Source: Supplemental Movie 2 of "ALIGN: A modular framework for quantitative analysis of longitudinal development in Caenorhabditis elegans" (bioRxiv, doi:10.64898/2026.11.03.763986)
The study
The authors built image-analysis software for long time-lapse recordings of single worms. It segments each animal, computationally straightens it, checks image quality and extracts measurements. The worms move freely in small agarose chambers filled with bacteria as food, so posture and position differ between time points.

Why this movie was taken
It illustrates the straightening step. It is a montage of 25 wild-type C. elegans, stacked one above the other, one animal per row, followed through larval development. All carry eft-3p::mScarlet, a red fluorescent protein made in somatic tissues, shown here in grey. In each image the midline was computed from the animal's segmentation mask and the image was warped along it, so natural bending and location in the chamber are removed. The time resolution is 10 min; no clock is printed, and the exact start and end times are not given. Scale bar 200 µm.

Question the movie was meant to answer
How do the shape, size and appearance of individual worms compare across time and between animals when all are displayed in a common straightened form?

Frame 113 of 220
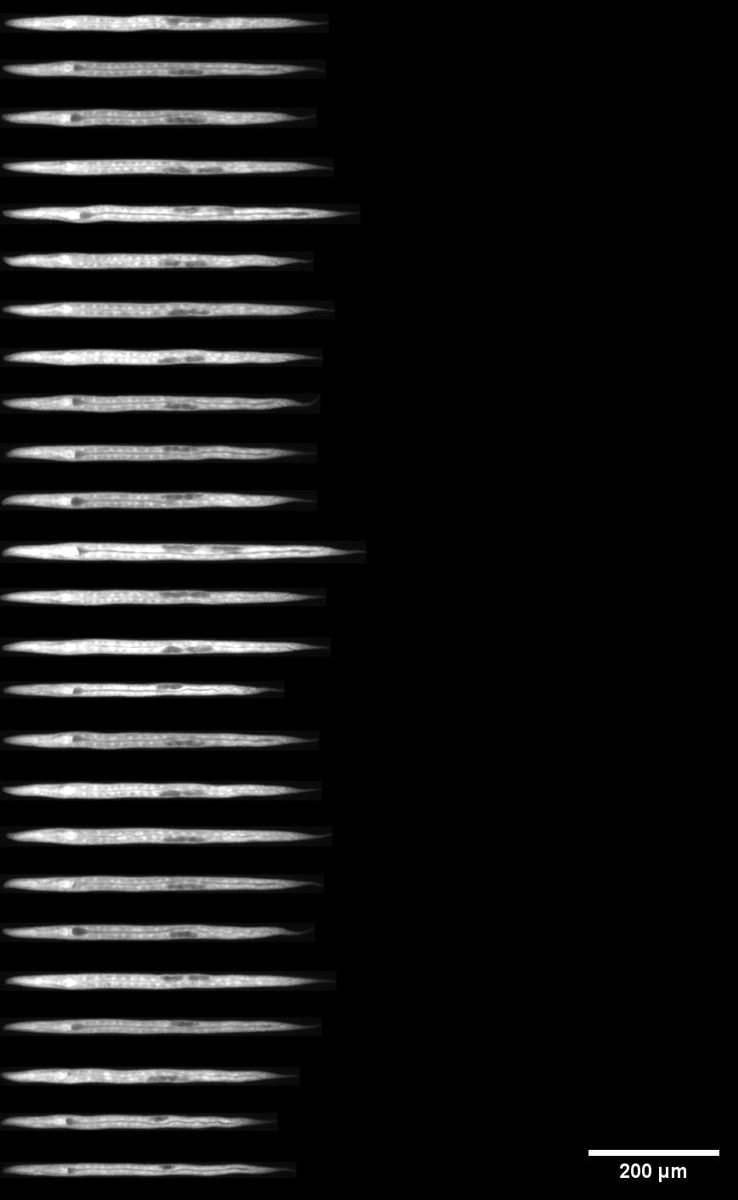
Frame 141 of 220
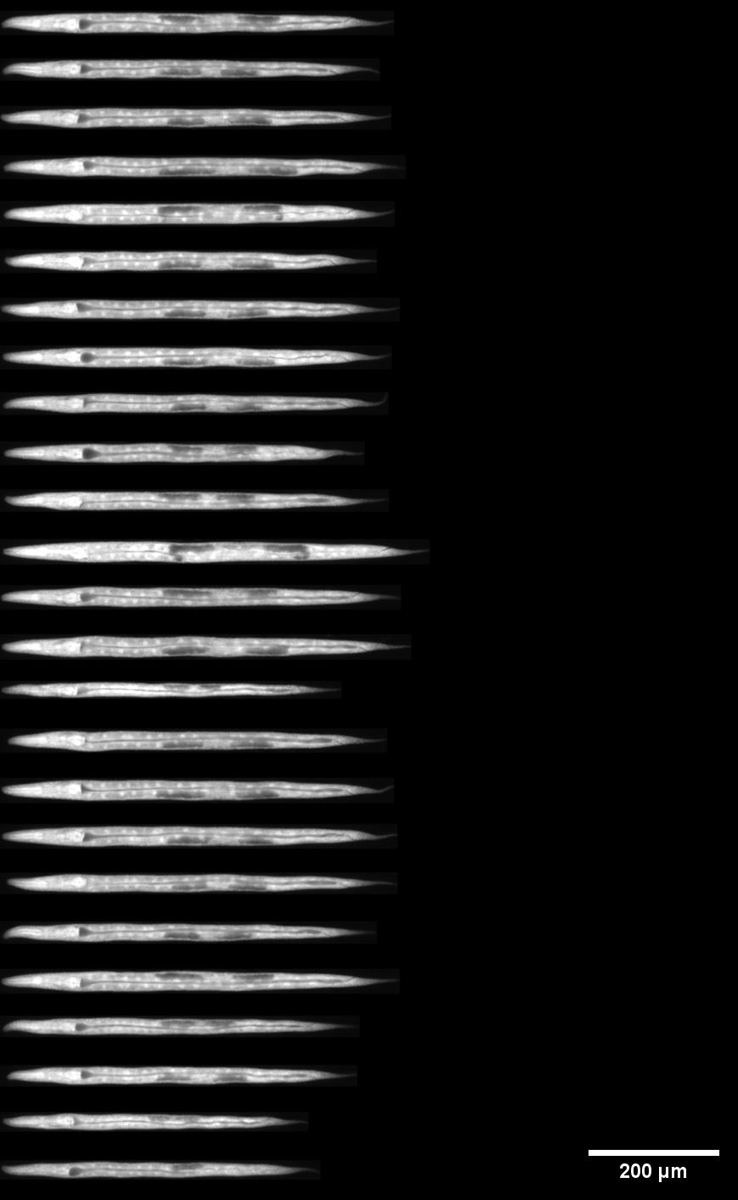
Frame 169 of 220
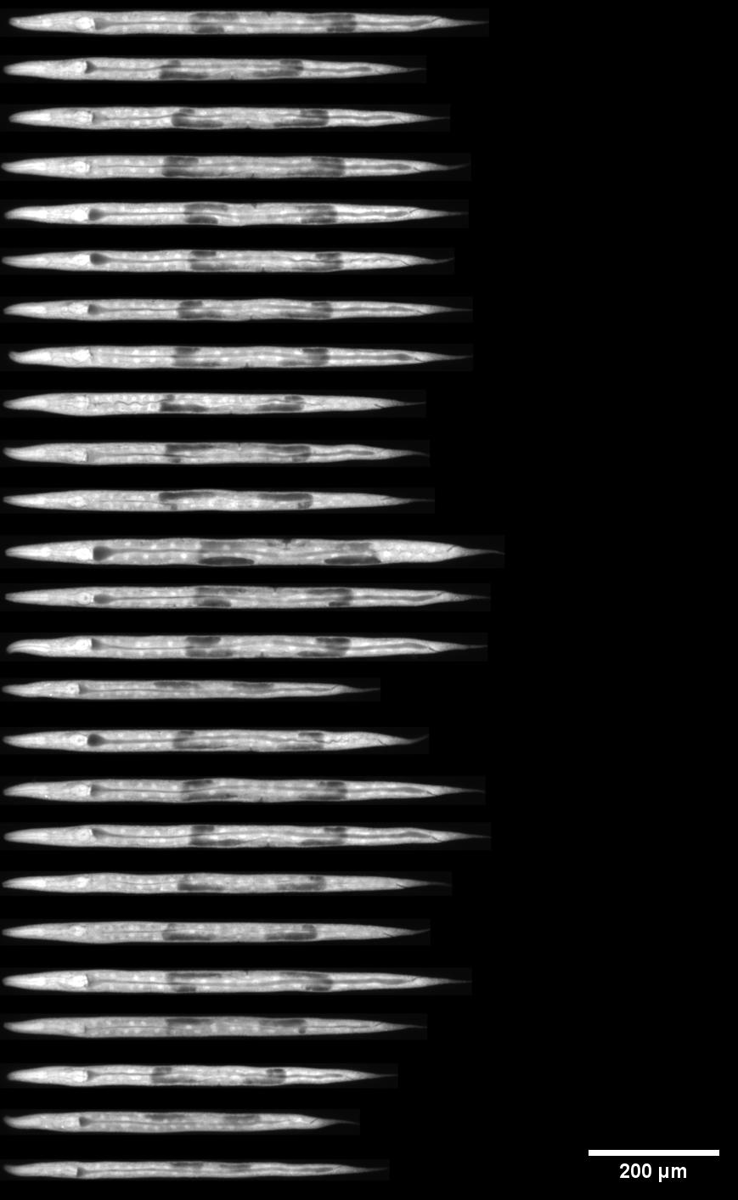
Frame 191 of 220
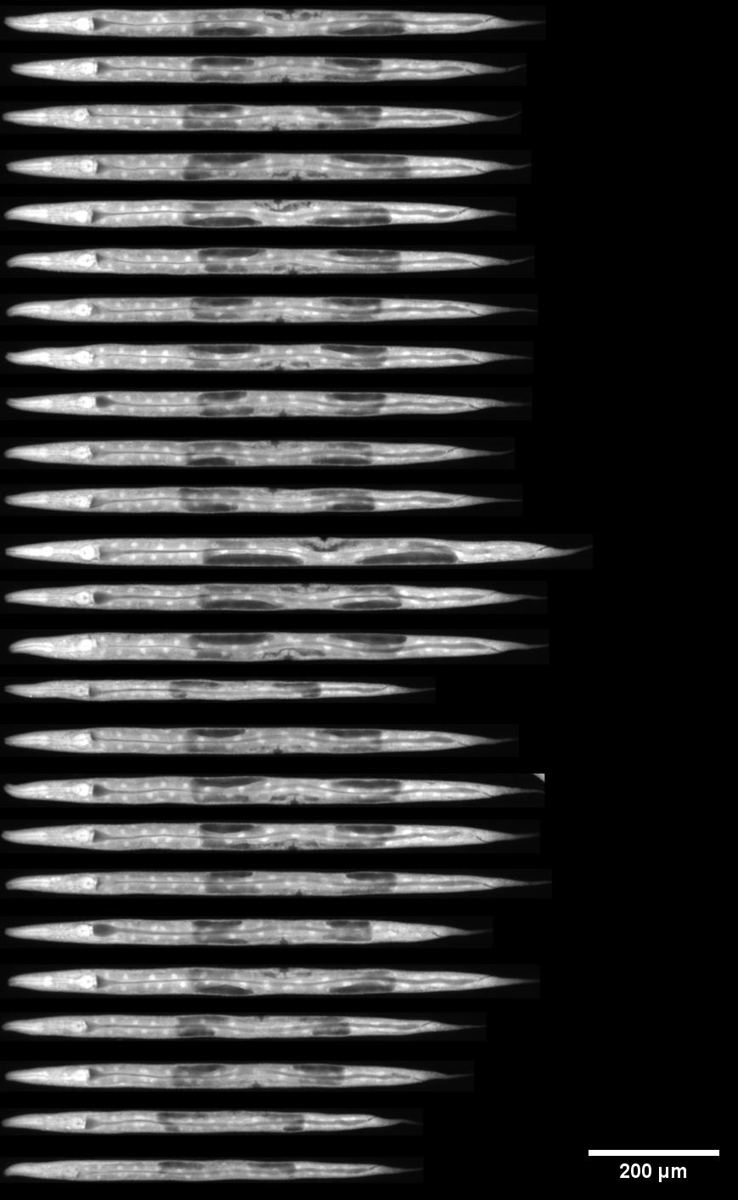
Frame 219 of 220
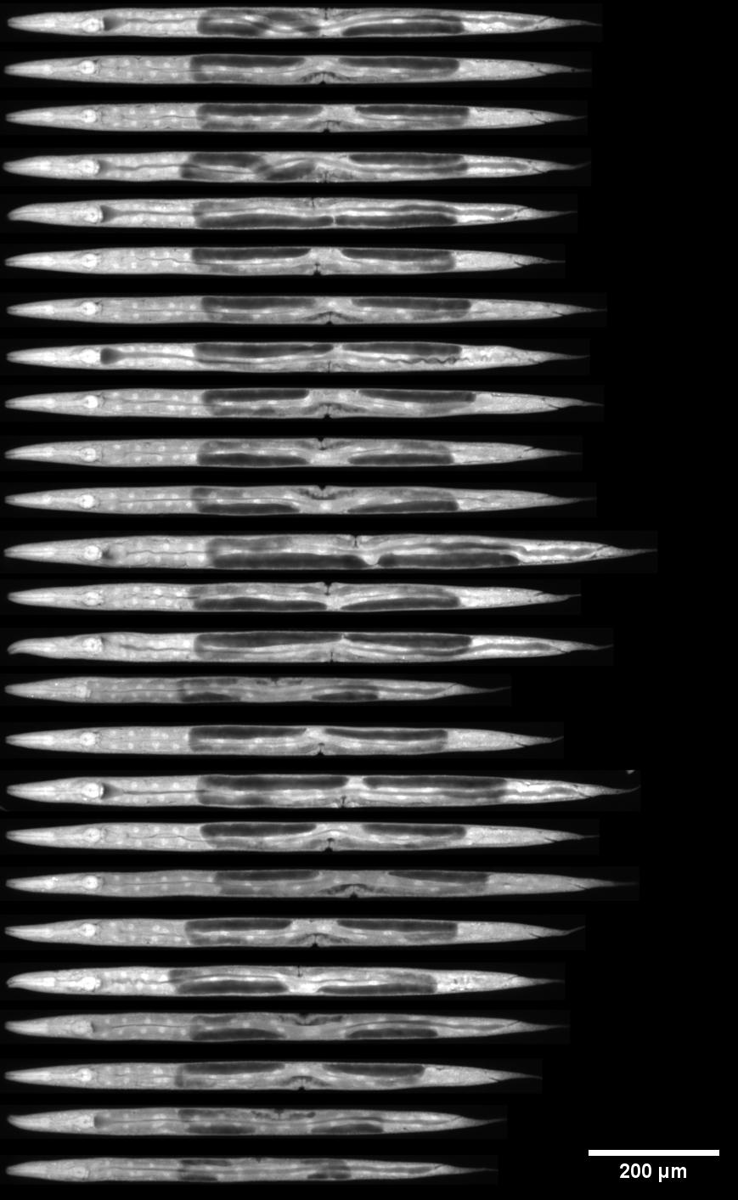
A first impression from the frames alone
A worm that runs early on the developmental schedule but ends small. Seen: worm 5 is among the two longest at the start, is the second to elongate out of the probable L2 molt (by about frame 113), and has a well-advanced L4 vulva and gonad by frames 182-201. It ends near 850-900 µm with a refilled gut lumen and a narrow vulval slit. Worm 19, near 960 µm, still has an open vulval arch at frame 219. Inference: size at a given molt and progress of the molting clock vary partly independently, so this animal may trade fast staging for less growth per stage. Established: size and developmental timing in C. elegans are coupled but not rigidly. Rotation can disguise the vulva.

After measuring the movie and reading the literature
One worm paused after a molt, ended small
One of 25 worms nearly stopped growing for about an hour and a half after its third molt, with its gut closed as if not feeding; it then grew at the normal rate but reached its last molt about 12% smaller than most of its siblings at that stage.

The first reader saw an early worm that ended small and suggested a trade of fast staging for growth. The first half is mostly right; the reason looks different. What I could not test comes first: pumping and the shed cuticle are not visible here, so feeding is inferred, and the pause is one event in one of 25 worms.

I measured length and volume for all 25 animals and read each molt from its growth plateau. Worm 5 starts as the second longest and is second through M1, M2 and M3. It is third, not second, to become adult, at about frame 214. In the last frame its volume is not small (rank 5-6 of 25), because it has already expanded as an adult. In the M4 plateau it is the smallest of 17 worms compared, 12% below the median in volume and 7% in length; one slow worm outside that set, worm 23, may be equally small. Its early rank is probably a head start, although its L2 was also short.

At M3 worm 5 is only 3% below the median. Directly afterwards it nearly stops growing: 0.039 per hour against 0.155 +/- 0.017 in the other 24. Over the same frames the gut lumen behind its pharynx stays closed. It reopens 9 frames after the M3 step; the other 24 of 24 reopen between -1 and +2 frames. Worm 5 reopens normally after M2 and M4. Once the lumen opens, growth is normal, and a shift of 9 frames, 90 min, puts its L4 curve on the cohort median with 1.6% error. Its L2 and L3 fold changes are also low (rank 22-23 of 25), so the pause need not explain everything.

L4 in this worm took 63 frames, against 50-60 in the seven other finishers; later worms are censored. Vulval cavities appeared at 27 frames after M3, within the range of 22-30 in 21 others, but at the late edge. The volume step at M3 is small (x1.10 against x1.16), so shedding may have been incomplete, or the true exit may be later.

A movie with masks of 100 worms gave no similar case in 83 animals.

The source paper does not describe this in the passages, Figs 3 and 5 and supplement text I checked. Lags after ecdysis are known (PMC13399346), as are an early-L4 nutritional checkpoint (PMC4063711) and the coupling of growth rate with stage length (PMC9170734). What is left as new is a size outcome in a single animal. A recording of pumping through M3 would decide it.

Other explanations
1) Trade-off of fast staging against growth per stage (first reader): about 10%. For: w5's L2 is short (43 against 49 frames) and its L2 and L3 fold changes are low (rank 22-23 of 25); M1 to M3 is the shortest of 25 (85 against 90.5 frames). Against: M3 size is only 3% low, and the stage that brings the deficit from 3% to 12% is the longest of the 8 finished ones. Across the cohort stage duration and growth rate are anti-correlated (rho -0.55 in L2, -0.80 in L3, n = 25; partly built in because rate contains duration).
2) True M3 exit is about f159-160 and f151 is a partial step, i.e. a prolonged M3 molt: about 35% as a description (it overlaps the best explanation). For: small step, closed lumen, and L4 counted from f160 is 54 frames, inside the 50-60 range. Against: vulval half-rise fits f151 better (+27; counted from f160 it would be +18, outside 22-30).
3) Early rank is a head start: likely (about 80%). Length at frame 1 predicts M1 time (rho -0.80), and L3 duration is average (42 frames). The short L2 speaks somewhat against a pure head start.
4) Segmentation or brightness artefact: under 3% for the stall. w5 is among the brightest animals, which inflates its L1 volume, but two thresholds, length and the gut lumen agree.
5) Shorter but fatter: rejected at M4 (width 28 against 29 px). After M4 it holds in part: shorter than most, but wide (rank 3 of 25 at f220).

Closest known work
PMC13399346 (opened; passages): nearest. After ecdysis some larvae, including wild type, show variable lags in the luciferase signal at the start of L2, L3 and L4 (L4lag), proposed as delays at nutritional checkpoints. Same: an individual pause just after a molt. Different: in their imaging, pumping and constant growth followed ecdysis; here growth nearly halts with the gut closed. Left as new: the size outcome of one such pause (about 12% small at M4).
PMC4063711 (opened): food removal arrests development in early L4 after the molt. Same stage; but imposed starvation, with vulval arrest.
PMC9170734 (opened): growth rate and stage duration are inversely coupled, and fold change per stage is nearly constant; growth and feeding stop in lethargus with constricted pharynx and intestine. Covers the general size-timing question; no such stall in the passages read.
PMC9047341 (opened): individual stage durations in 103 larvae; no size in the passages read.
PMC4464634 (not opened): vulval L4 substages.

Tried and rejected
First lumen metric was noisy because the pharyngeal bulb was mislocated, and did not single out w5; replaced in a check, where the M2, M3 and M4 closures are visible in most worms. Automatic molt calls gave some spurious extra events, removed by hand. L1 volumes are distorted by saturation and a brightness dip near frames 20-40, and the M1 volume of w5 is probably inflated. Automatic lumen closure before M4 found none for w5 and was dropped. No exact frame repeats were found in rows 5, 12 and 19. The search for a second stalled animal in the 100-mask movie found none after the third detected molt.

